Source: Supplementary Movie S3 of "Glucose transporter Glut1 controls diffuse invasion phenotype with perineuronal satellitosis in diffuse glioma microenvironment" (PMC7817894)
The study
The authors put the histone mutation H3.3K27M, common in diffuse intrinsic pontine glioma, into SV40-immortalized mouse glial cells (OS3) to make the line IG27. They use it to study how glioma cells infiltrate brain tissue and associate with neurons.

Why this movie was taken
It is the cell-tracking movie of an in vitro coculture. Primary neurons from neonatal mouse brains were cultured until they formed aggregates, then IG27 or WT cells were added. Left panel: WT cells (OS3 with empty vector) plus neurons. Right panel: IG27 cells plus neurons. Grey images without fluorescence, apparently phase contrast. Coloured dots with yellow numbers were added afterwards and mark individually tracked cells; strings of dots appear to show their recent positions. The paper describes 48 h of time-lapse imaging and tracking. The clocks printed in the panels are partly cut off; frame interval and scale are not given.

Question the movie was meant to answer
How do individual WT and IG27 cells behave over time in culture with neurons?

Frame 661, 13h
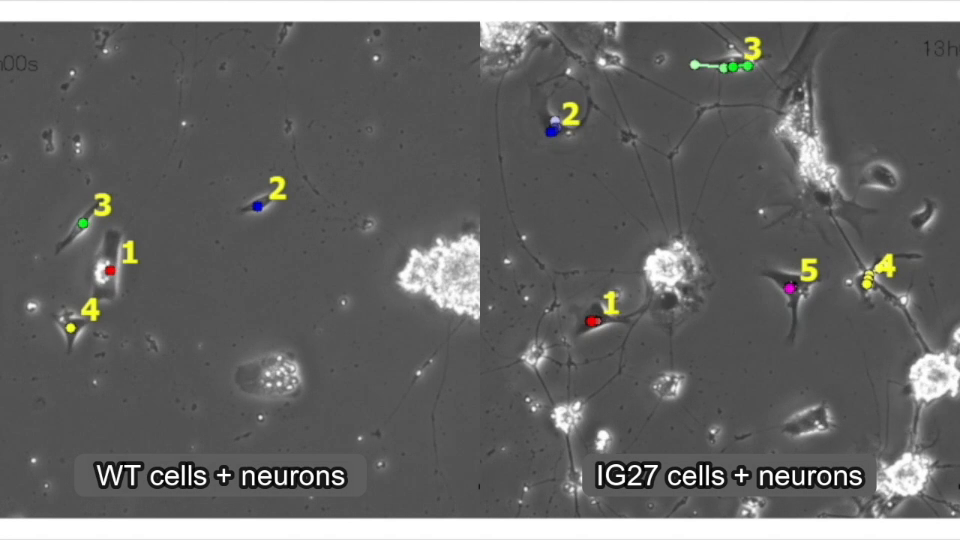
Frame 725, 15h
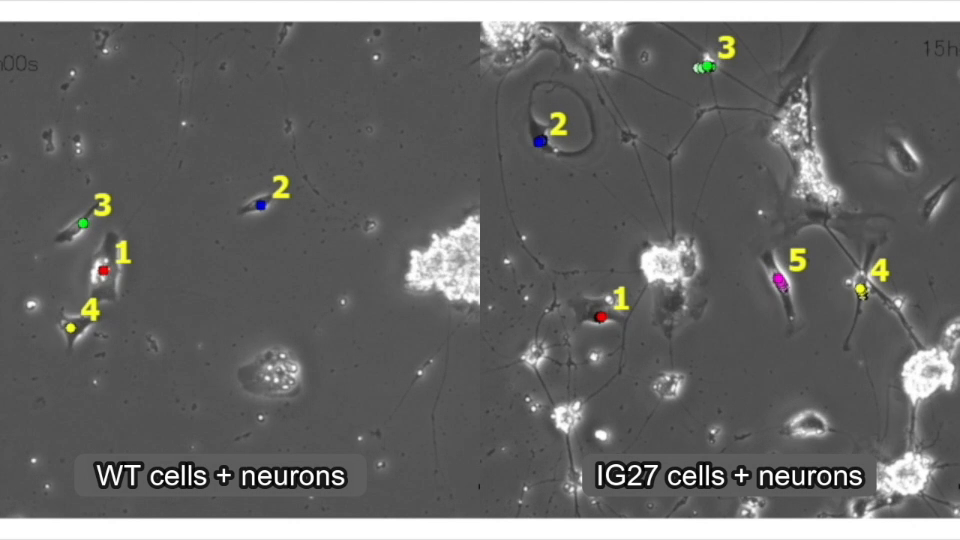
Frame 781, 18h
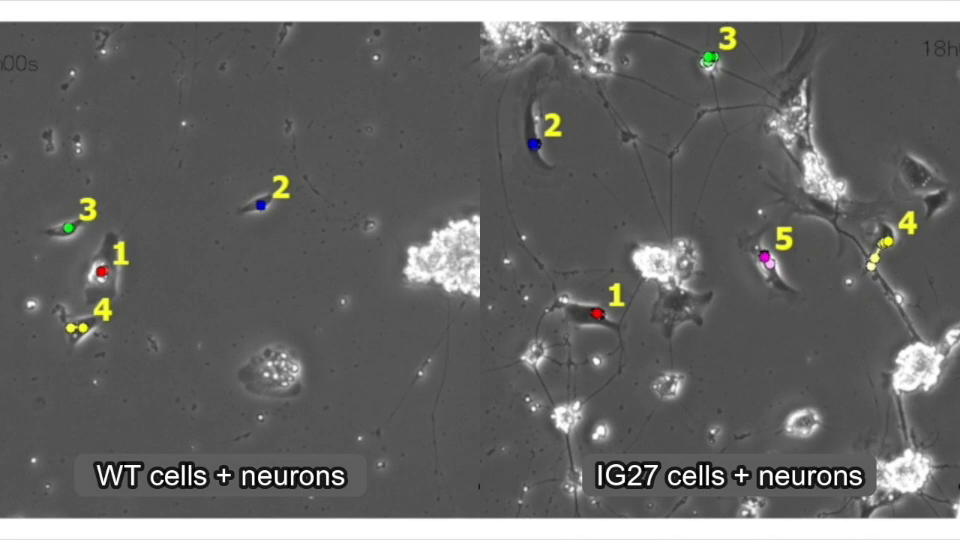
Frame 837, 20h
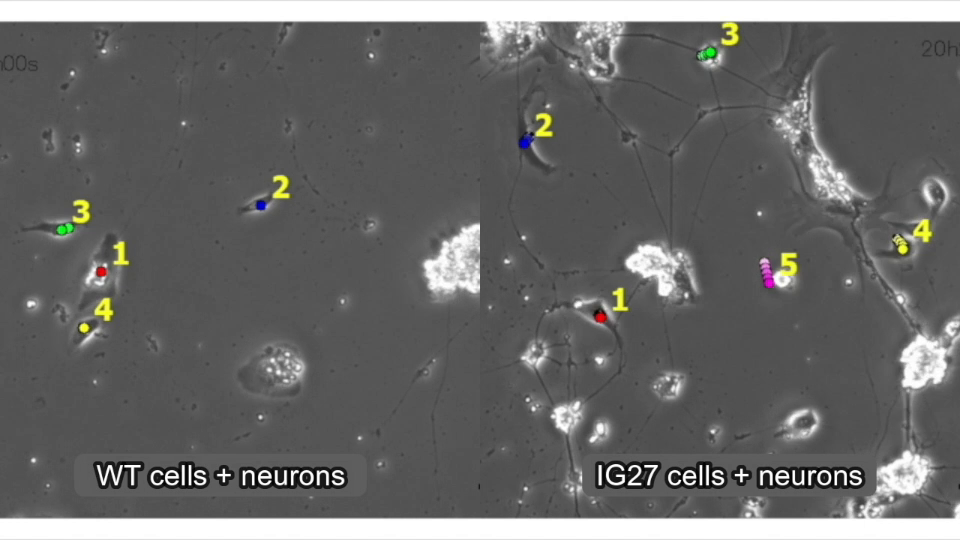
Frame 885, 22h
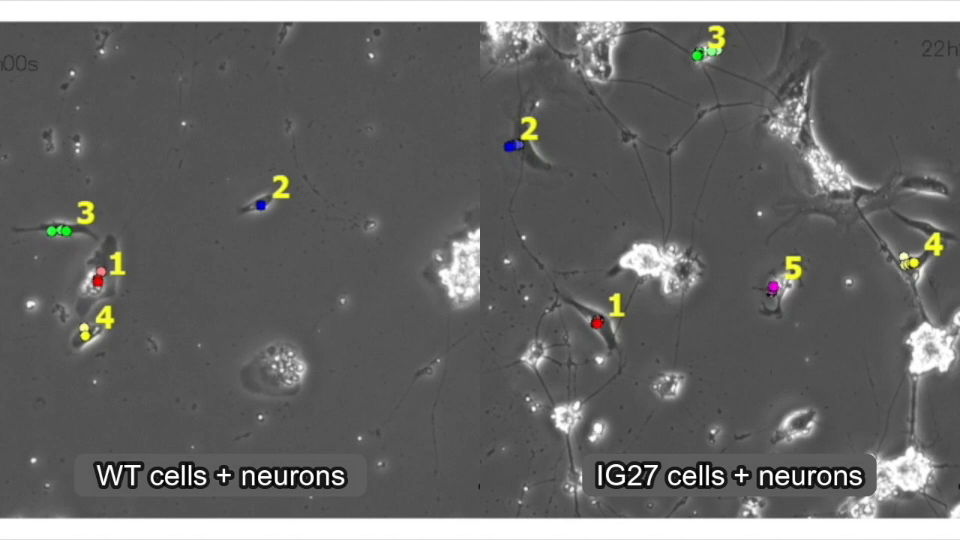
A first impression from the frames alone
One IG27 cell becomes a closed ring around bare substrate, collapses to a crescent, then begins to reopen. By frame 652 cell 2 has its body on one side and a thin continuous rim enclosing apparently empty substrate. The ring widens through frame 749 and is a narrow crescent by 773. The crescent opens into a wide arc from about 919, and by 993 it again carries a thin rim. The other tracked cells do not do this. A cell can encircle substrate when two process tips meet, or when a hole opens in a thin lamella (established). Recurrence in one cell suggests a persistent state, such as two lateral fronts that keep curving toward each other or weak central adhesion, rather than a chance shape (inference).

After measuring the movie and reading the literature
One mouse glioma cell becomes a temporary ring
One crawling mouse glioma cell spent about eight hours as a widening ring around what looks like bare dish, then shrank to a crescent that never closed again; how the ring first formed could not be settled from pictures taken every 20 minutes.

A crawling cell is usually a solid sheet. The first reader noticed that IG27 cell 2 became a ring, collapsed to a crescent, and seemed about to form a ring again. The ring and collapse are real, in one cell of one recording. The recurrence is not.

How it formed is untested: images are 20 min apart, unlabelled, and phase contrast only. Closure of the ring is also firm for only part of the time.

Movie S2 shows the same field without tracking dots until 39 h, which rules out the overlay. The ring begins earlier than reported. At 8h40-9h00 a bright-edged gap appears beside the body, near a bead and a neurite, at a place the body had just left. It grows from 719 to about 4,680 px by 15h00, with rim contrast over 87-100% of angles. Stricter tests of the weakest point agree only partly: by absolute grey level the early ring is no more closed than the later crescent, and local contrast separates them modestly and noisily. Closure is best supported from 14h20 to 16h20. The inside matches blank substrate, though a very thin film is not excluded. From 16h20 to 17h00 the far rim sweeps onto the body with no visible break.

The crescent never closes again. Rim coverage is 38-77% at 22h-29h; 84% at 30h fails the weakest-point test. The cell ends without a ring. A persistent ring-making state is unsupported.

The ring was small first and widened, which disfavours two long fronts meeting late. A hole through the cell's own lamella (about 50%) and a small gap enclosed by processes and the neurite, then sealed (about 35%), both remain. I first read later pockets in the cell body as extra holes that merged. The measurement went against that: they open into the main gap, so bays of one scalloped edge fit better.

No single-cell ring appeared in sampled images of WT Movie S1 or IG27 Movie S4, 0 of 2, which is too little to link it to H3.3K27M. The paper's text, Fig 2 and supplement legends do not mention it; Fig S5 could not be displayed. The nearest opened work is on toxin- or drug-induced holes in endothelial cells, which reseal from the edge. What is left as new is one undrugged example in a glioma-model cell, of modest interest.

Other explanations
1. Gap enclosed by short processes, or by body, process and neurite, later sealed by contact or self-fusion: about 35%. For: bead and neurite at the site, incomplete early closure, one 20-min interval. Against: rim coverage 92-98% already at 9h00-10h00. The first reader's tip-to-tip version is therefore open at small scale; two long fronts meeting late is disfavoured because the ring was small first.
2. Phase-bright vacuole or blister that opened: about 5%. Bright oval at 8h40; halo explains it.
3. Ultrathin film fills the ring: about 5%. Interior matches blank, but phase contrast cannot exclude it.
4. Rim made by a neurite or second cell: under 5%. It moves with, and collapses into, the body.
5. Overlay or splice artefact: excluded by the unannotated S2 copy.
6. Persistent ring-forming state: not supported, 1 ring and no second through 39 h; a long-lived open crescent is real.

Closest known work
Nearest opened: PMC5490010, transendothelial cell macroapertures. Same: a hole in a thin spread cell widens like dewetting, with an actomyosin cable at its edge. Differs: toxin-triggered endothelial cells, width limited to about 10 um, closing by inward lamellipodial waves.
PMC8185649 (opened): holes in HUVEC under a ROCK inhibitor, sealed with WAVE enrichment; small, drug-induced.
PMC10959525 (opened): caveolin-1 limits number, opening speed and size of toxin-induced holes.
Left as new: only a single unlabelled example in a glioma-model cell, without toxin or drug, in which the ring collapses onto the body. Whether it is the same mechanism is untested.
Epithelial self-fusion after self-contact is recalled from memory; a guessed id could not be opened. No glioma or astrocyte match in searches, which covers only open titles and abstracts.

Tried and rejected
Global-threshold flood fill found a closed contour in only 3 images (14h40, 15h00, 16h00), plus one 68-px speck at 31h40; I attribute the failures to uneven halo, but they also fit weak points in the rim. A ridge search returned no output. Merging of several holes, which I first favoured from a check, is withdrawn after checks. A second ring is rejected. Other ring-like shapes in S2 (18h40-20h40, 31-32h) are spaces between cells, processes and neurites as far as seen. An IG27-specific effect is not testable.

